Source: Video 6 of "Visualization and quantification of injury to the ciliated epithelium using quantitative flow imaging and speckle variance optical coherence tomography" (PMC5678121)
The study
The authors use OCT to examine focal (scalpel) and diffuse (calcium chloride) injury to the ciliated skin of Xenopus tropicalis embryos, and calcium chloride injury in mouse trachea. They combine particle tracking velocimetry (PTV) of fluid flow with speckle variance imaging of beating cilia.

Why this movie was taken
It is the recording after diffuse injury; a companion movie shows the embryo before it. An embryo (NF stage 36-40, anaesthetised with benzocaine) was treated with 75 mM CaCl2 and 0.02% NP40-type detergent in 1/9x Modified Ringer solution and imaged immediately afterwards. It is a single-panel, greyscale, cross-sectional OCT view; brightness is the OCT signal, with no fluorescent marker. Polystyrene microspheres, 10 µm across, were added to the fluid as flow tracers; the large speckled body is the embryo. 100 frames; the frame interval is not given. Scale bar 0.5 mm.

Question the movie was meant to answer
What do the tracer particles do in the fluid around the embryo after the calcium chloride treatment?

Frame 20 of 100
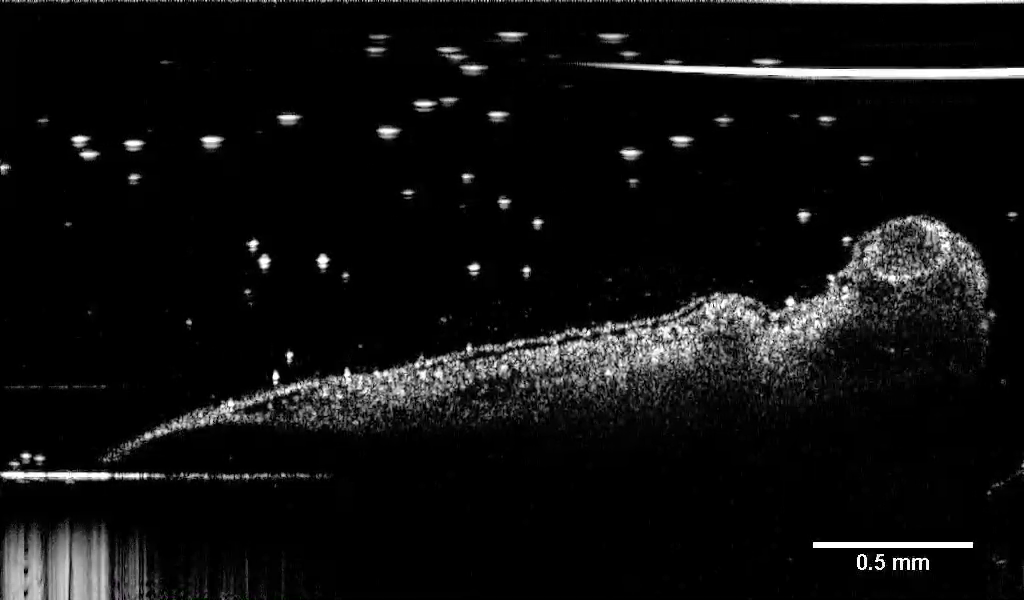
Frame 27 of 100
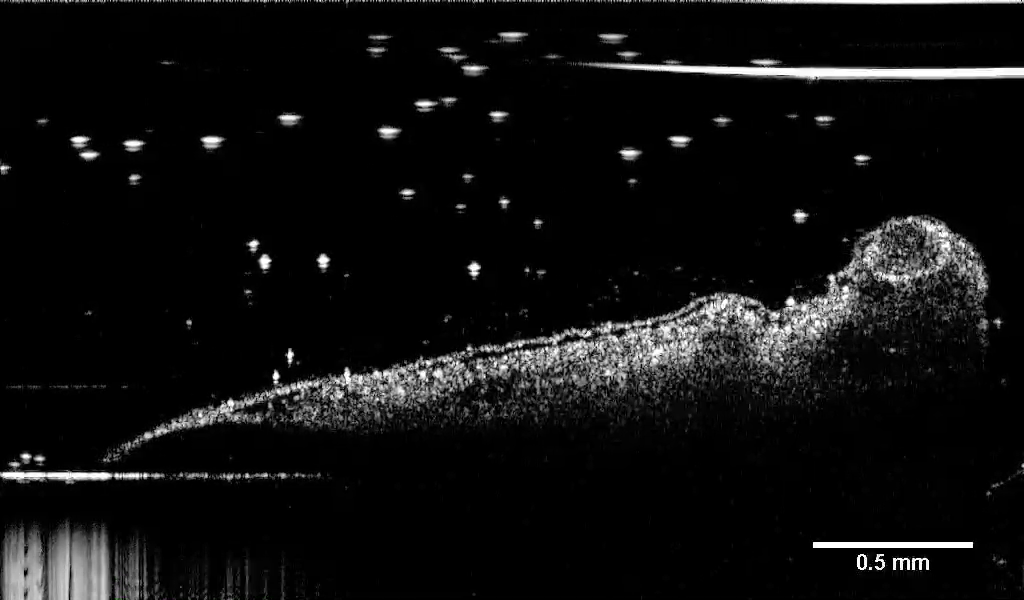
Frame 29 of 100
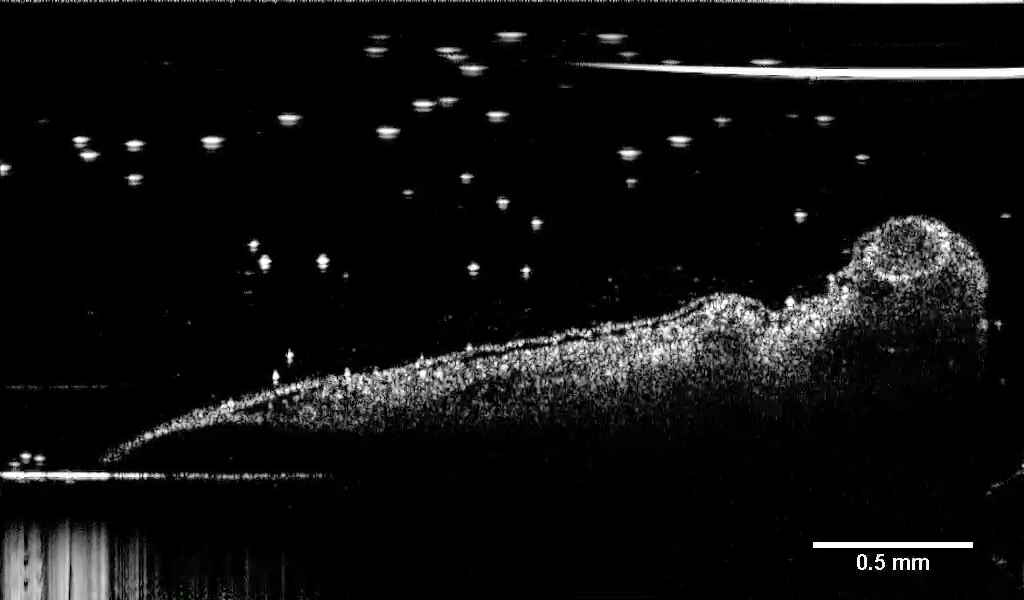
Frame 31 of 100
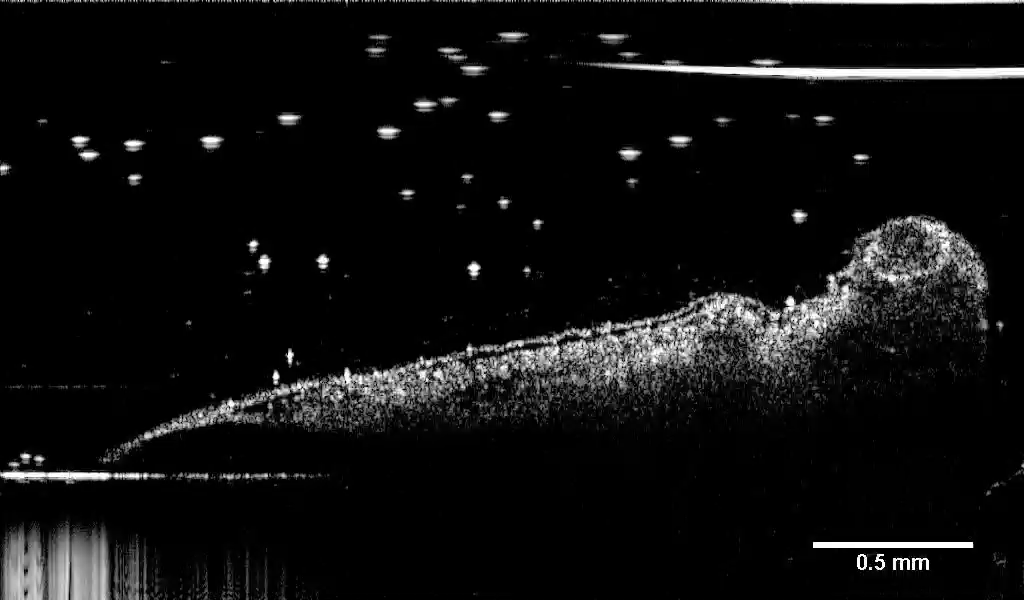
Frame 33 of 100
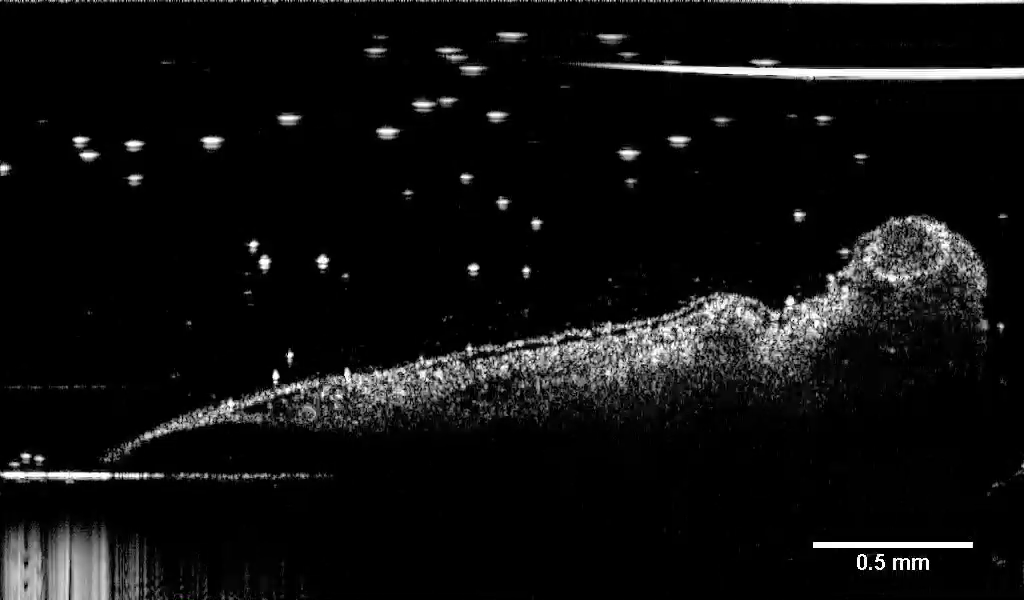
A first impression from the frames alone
The head may keep a weak local pump while the trunk pump is lost. Seen: the tracer closest to the front of the head moves steadily tailward along the head's curve, about 230 µm by frame 100 (earlier measurement). Tracers higher above and behind the eye move about 100 µm, over the neck and front trunk 40-70 µm, and over the tail about 10 µm or less. The pace shows no late burst and no obvious run-down. Established: beating cilia drive the fastest flow close to the skin, and calcium with detergent removes cilia. Inference: deciliation may be regionally incomplete, with some head multiciliated cells more resistant or less exposed. Squeezing of a background current over the bulging eye is the main rival. The near-head value rests on very few beads.

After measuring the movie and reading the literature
Weak flow persists around one treated frog head
In one frog embryo treated to strip its skin of beating cilia, water still streams slowly past the front of the head while it almost stops over the trunk and tail, most likely because something at the head, probably a few surviving cilia, is still driving it.

This rests on one treated embryo. No staining, fixed control, neighbouring slice or second treated recording exists to settle the cause, and the direct look for surviving head cilia was not significant.

An intact Xenopus embryo pushes water from head to tail with scattered multiciliated cells. In the untreated companion, near-skin water runs 7-10 µm per frame over the head and 8-9 over the trunk, so the trunk is not normally slow. After calcium chloride with detergent, speed falls smoothly from head to tail (Spearman 0.92, 31 tracks). At matched places it is 32-46% of the earlier value at the front and top of the head (one bead), a median 26% above and behind the eye (four beads), 8% mid-trunk and 3% at the rear trunk and tail. The body does not drift.

Is it a pump, or a leftover current slipping over a bulge? Passive flow must slow toward skin. For a sphere fitted to the head, it predicts that the front bead should slow to 0.12-0.58 of its first speed; it rises 1.91-fold. A bead beside the face is also fastest nearest the skin. Only these 2 of 9 head beads show a significant rise toward the skin. Four distant beads show no relation, one has too few points, and two close behind the eye speak against a whole-head pump: one barely moves, the other soon slows, and their ratio is only 5-14%. Beads beside the face move forward and down, opposite to the stream above, so the flow parts around the head. Still water at the tail argues against a tank-wide current. I infer a local active drive at the front of the head.

What drives it is untested. Skin flicker, which marks beating patches in the intact embryo, survives in 4 of 7 head patches and 7 of 18 elsewhere (p = 0.66), or 1 of 5 and 1 of 14 at a stricter threshold (p = 0.47). One strong patch remains on top of the eye. Cells outside the slice, nasal-pit cilia or mouth movement remain possible.

Specks the authors call shed cilia hang over the trunk and not the head; a swept-clear head or less shedding there would look the same.

The source paper says remaining patches can drive flow and shows residual speed in 6 of 6 embryos (Fig 4), yet calls this recording stopped. Its own Fig 3b and 3d show streaks and vectors round the head. The addition is the location and the non-passive speed profile in this one animal. Chance uneven treatment is enough; resistant head cells are a guess.

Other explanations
(1) Background current squeezed over the eye: predicts slowing along the front bead's path (0.12-0.58) and was seen to rise 1.91-fold; tail still; about 0.1, not zero because this rests on one bead and a sphere. (2) Uniform partial loss of an intact head-fast gradient: the intact companion has no such gradient and ratios run 0.03-0.46; about 0.03. (3) Momentum left from pipetting: not expected to last at this scale and should not be fastest at the wall; about 0.03. (4) Other head drive (nasal-pit cilia, mouth or throat movement, mucus release): not excluded; the outward face beads fit it; about 0.1 for the non-ciliary forms. (5) Bead settling: uniform 0.13 µm/frame, vertical; excluded as the cause. (6) Shared by all: one embryo, so chance uneven exposure is enough to explain why the head is spared.

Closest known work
PMC5678121 (source, opened in full) is nearest: it already reports that remaining ciliary patches keep driving flow after this treatment. Left as new: that in this one recording the residual flow is at the head, and that its speed profile is not that of passive flow. PMC12019409 (opened at passages on deciliation): Xenopus cilia loss and regrowth; no regional sparing in those passages. PMC12110593 (opened at passages): calcium shock as positive control for cilia detachment, bead-flow assay; no regional sparing in those passages. PMC10482390 (abstract only): developmental loss of multiciliated cells, a different process.

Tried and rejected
Passive squeezing (wrong sign, one bead); uniform scaling of an intact gradient; settling; drift. My first matched table gave 0.175 at the head front and 0.036 over the eye near skin; the first was mostly face beads compared with dorsal beads, and the second traces to a static spot in the body's shadow; both replaced in a check, where the face beads have no match. A first Spearman including static spots inside the eye was -0.28, p = 0.07, redone with outside-body tracks only. Ten-frame speckle variance did not separate head from trunk. Flicker area looked better kept on the head (45 of 126 px against 60 of 377), but patch counts are not significant. Debris lag correlation had low power for slow drift.

